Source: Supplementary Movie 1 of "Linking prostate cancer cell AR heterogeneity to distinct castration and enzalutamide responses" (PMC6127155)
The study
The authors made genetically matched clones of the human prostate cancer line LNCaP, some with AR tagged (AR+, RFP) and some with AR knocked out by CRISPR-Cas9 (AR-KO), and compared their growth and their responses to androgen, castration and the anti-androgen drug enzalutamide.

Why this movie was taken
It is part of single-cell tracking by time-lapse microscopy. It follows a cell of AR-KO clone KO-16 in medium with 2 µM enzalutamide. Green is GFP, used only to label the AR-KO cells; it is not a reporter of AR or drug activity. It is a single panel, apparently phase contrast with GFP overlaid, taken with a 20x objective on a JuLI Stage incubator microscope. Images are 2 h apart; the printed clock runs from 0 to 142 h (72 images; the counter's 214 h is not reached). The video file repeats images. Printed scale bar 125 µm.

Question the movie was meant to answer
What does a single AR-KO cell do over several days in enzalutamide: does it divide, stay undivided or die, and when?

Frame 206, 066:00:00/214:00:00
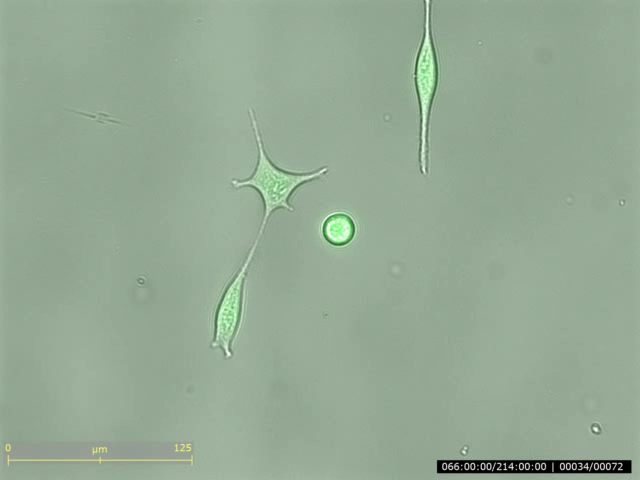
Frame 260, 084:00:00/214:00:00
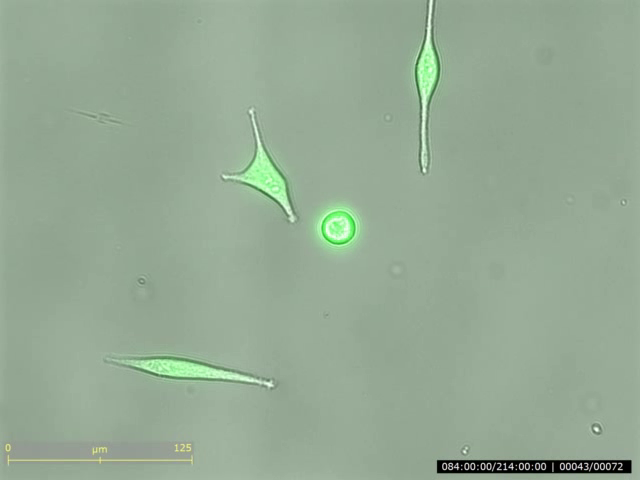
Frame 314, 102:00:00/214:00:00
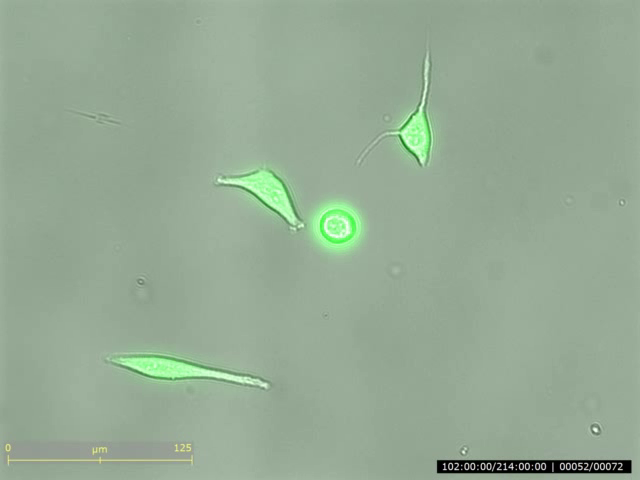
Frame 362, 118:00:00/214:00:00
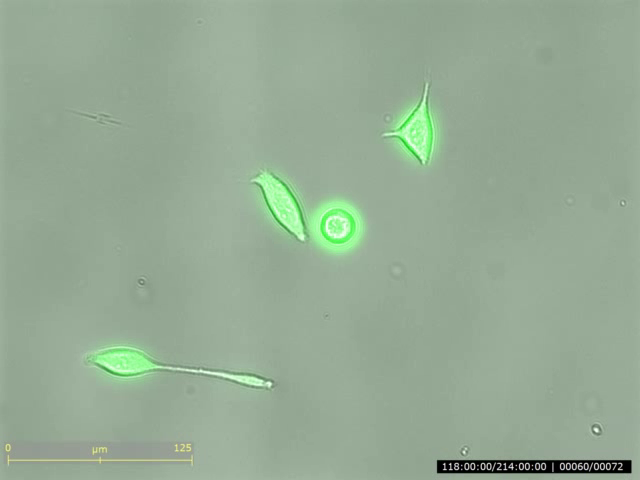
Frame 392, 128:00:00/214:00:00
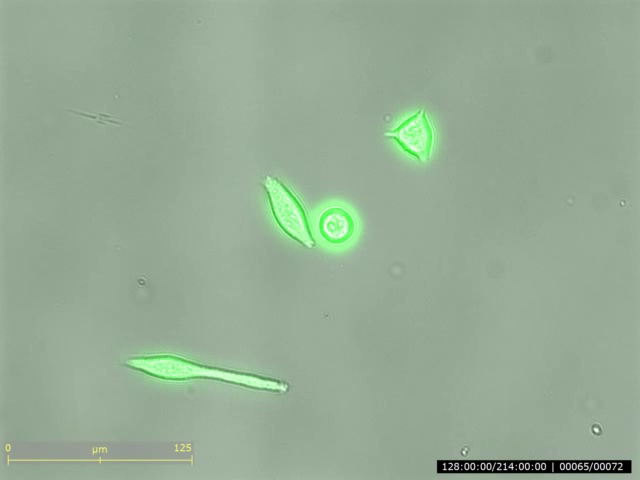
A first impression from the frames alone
A cell stays spherical for about 76 h without dying or dividing, then resumes adhesion through a neighbour rather than the substrate. Seen: the spread spindle (50–52 h) is a smooth sphere by 54 h, with no furrow, blebbing or GFP loss. It stays round to about 130 h, becomes a teardrop at 132 h with its point on the neighbour's flank, then forms a broad straight junction by 138–142 h. Known: mitotic arrest usually ends in slippage or death within a day or two, and epithelial cells that lose matrix adhesion often undergo anoikis. Inference: this may be a viable state with little substrate adhesion, perhaps post-slippage, in which cadherin contact restores polarity before integrin spreading. Such a state could be miscounted as dead or mitotic. The rounding came about 22 h after the last one, against 28 h for the earlier cycle, so an aborted early mitosis is possible.

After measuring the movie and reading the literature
A round cancer cell lived three days, then reattached
In a film of prostate cancer cells under enzalutamide, one of four related cells rounded into a ball and stayed undivided and apparently alive for about 76 hours, slowly enlarging, until a neighbour crept up and the two joined along a broad contact; whether the contact caused the change is untested.

The tests that would settle cause are missing: there is no DNA, cyclin or viability marker, no cadherin block and no matched isolated AR-KO cell. What follows is one cell, 1 of 4 descendants of one founder.

The observation is real. The cell is a spindle at 52 h and a smooth sphere in all 39 images from 54 to 130 h. It becomes a teardrop touching its neighbour at 132 h and shares a broad straight boundary with it by 134 h. New images arrive every 2 h, so repeated frames do not explain it.

It was probably alive. It grew from about 32 to 35 pixels across while fixed debris kept its size, held its place, kept its label and finally changed shape. Two measurements limit this. Texture motion did not separate it from dead or static controls, and the siblings brightened as well. Keeping GFP is also weak proof of health: a round AR-KO cell in Movie 3 kept it for over 50 h, then lost it and turned granular.

Long mitotic arrest fits poorly. The founder measured 35 pixels when it rounded to divide, and a metaphase bar is visible in one cell at 32 h. The sphere began smaller, showed no plate and reached that size after about two days. The comparison rests on one mitotic cell and one unsplit pair. A short failed mitosis near 54 h remains possible, since 22 h is close to the paper's cycle time. The siblings show no clear further division through 140 h, so lack of division is not special to the sphere.

The contact claim is only partly supported. The neighbour did the approaching: the gap fell from 26 to 8 pixels while the sphere stayed put. Contact and shape change fall within one 2 h interval, so their order is unseen. Two of two isolated AR+ cells respread with no neighbour, after about 14 and 22 h round, so contact is not generally required. In favour of contact, the one AR-KO sphere without a spread neighbour died. One case each way, in different clones, decides nothing. This sphere had not flattened on the dish when the movie ended. A shared disturbance at 130 h was checked; only the top cell changed abruptly.

The paper reports cycle times, clone sizes and deaths, not this event. Viable round cells that later reattach are known in other lines, interphase rounding is known, and LNCaP attach weakly. This is a long single-cell example of a known kind, and a caution against scoring round cells as mitotic or dead by shape alone.

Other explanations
1. Failed mitosis and slippage, cell left round: about 22%. For: rounded 22 h after the last mitotic rounding, near the paper's about 20 h median AR-KO cycle. Against: smaller than the mitotic cells measured (n=1 plus one unsplit pair), no plate, size rises; continuous 76 h arrest would far exceed the 18 h mean time to death in KSP-inhibited HeLa, though that is a drug arrest in another line. A brief failed mitosis is not excluded at 2 h sampling. 2. Dead or dying sphere dragged by the neighbour: about 4%. Against: GFP kept, growth, new shape; no viability dye. Movie 3 shows that a round AR-KO cell can keep GFP for over 50 h and still die, so GFP retention shows it was not yet lysed, not that it was healthy. 3. Live but passive sphere, with the neighbour doing the work of contact: about 35% for that step, and compatible with the best reading; the neighbour did all the approaching and the bridge formed within one unseen 2 h gap. 4. Shared disturbance at about 130 h: about 9%. For: the top cell changed abruptly at 128-130 h (changed-area fraction 0.87). Against: middle and low cells did not, background constant, Movie 2 cell quiet at the same clock. 5. Repeated frames or focus: under 2%.

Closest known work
Nearest, opened: PMC8124513. HeLa, SW620 and C33a release viable round cells, mostly around division, that can proliferate and suddenly reattach, with time-lapse. Same: viable, reversible low-adhesion round state. Left as new: only one LNCaP AR-KO cell followed for 76 h, anchored rather than floating, rounding well after division, and rejoining at a neighbour. PMC10165398 (opened): interphase rounding by adhesion loss resembles mitotic rounding and cells can respread; enzyme-induced, minutes. PMC4223027 (opened): LNCaP attach weakly; low seeding density hurt growth, attributed by its authors to scarce cell contacts; no tracking of one round cell in the passages read. PMC3006339 (opened): mitotic-arrest fates. PMC2864199 (abstract only): E-cadherin-dependent contacts and anoikis resistance. PMC3923115 (abstract only): switch between adherent and suspended COLO 205 cells.

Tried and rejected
Texture correlation as a life test: dead cell 0.53-0.88 and static mark 0.52-0.71 overlap the sphere's 0.32-0.81. Core GFP: saturated, replaced by halo, which rises in siblings too. Automatic scale bar: failed. Watershed of the mitotic pair: failed. First crop of mitosis 1 cut, redone. Automatic image boundaries in Movie 2 failed; regular frames used. Automatic outline of the Movie 4 cell failed (background merged); its times rest on the eye. Movie 2 outline worked: length ratio 1.1-1.4 at 4-18 h, above 3 from 34 h. Medium-change artefact: not supported. Corrected from my first report: Movie 2 and 4 times, and the omission of the isolated AR-KO sphere that died.

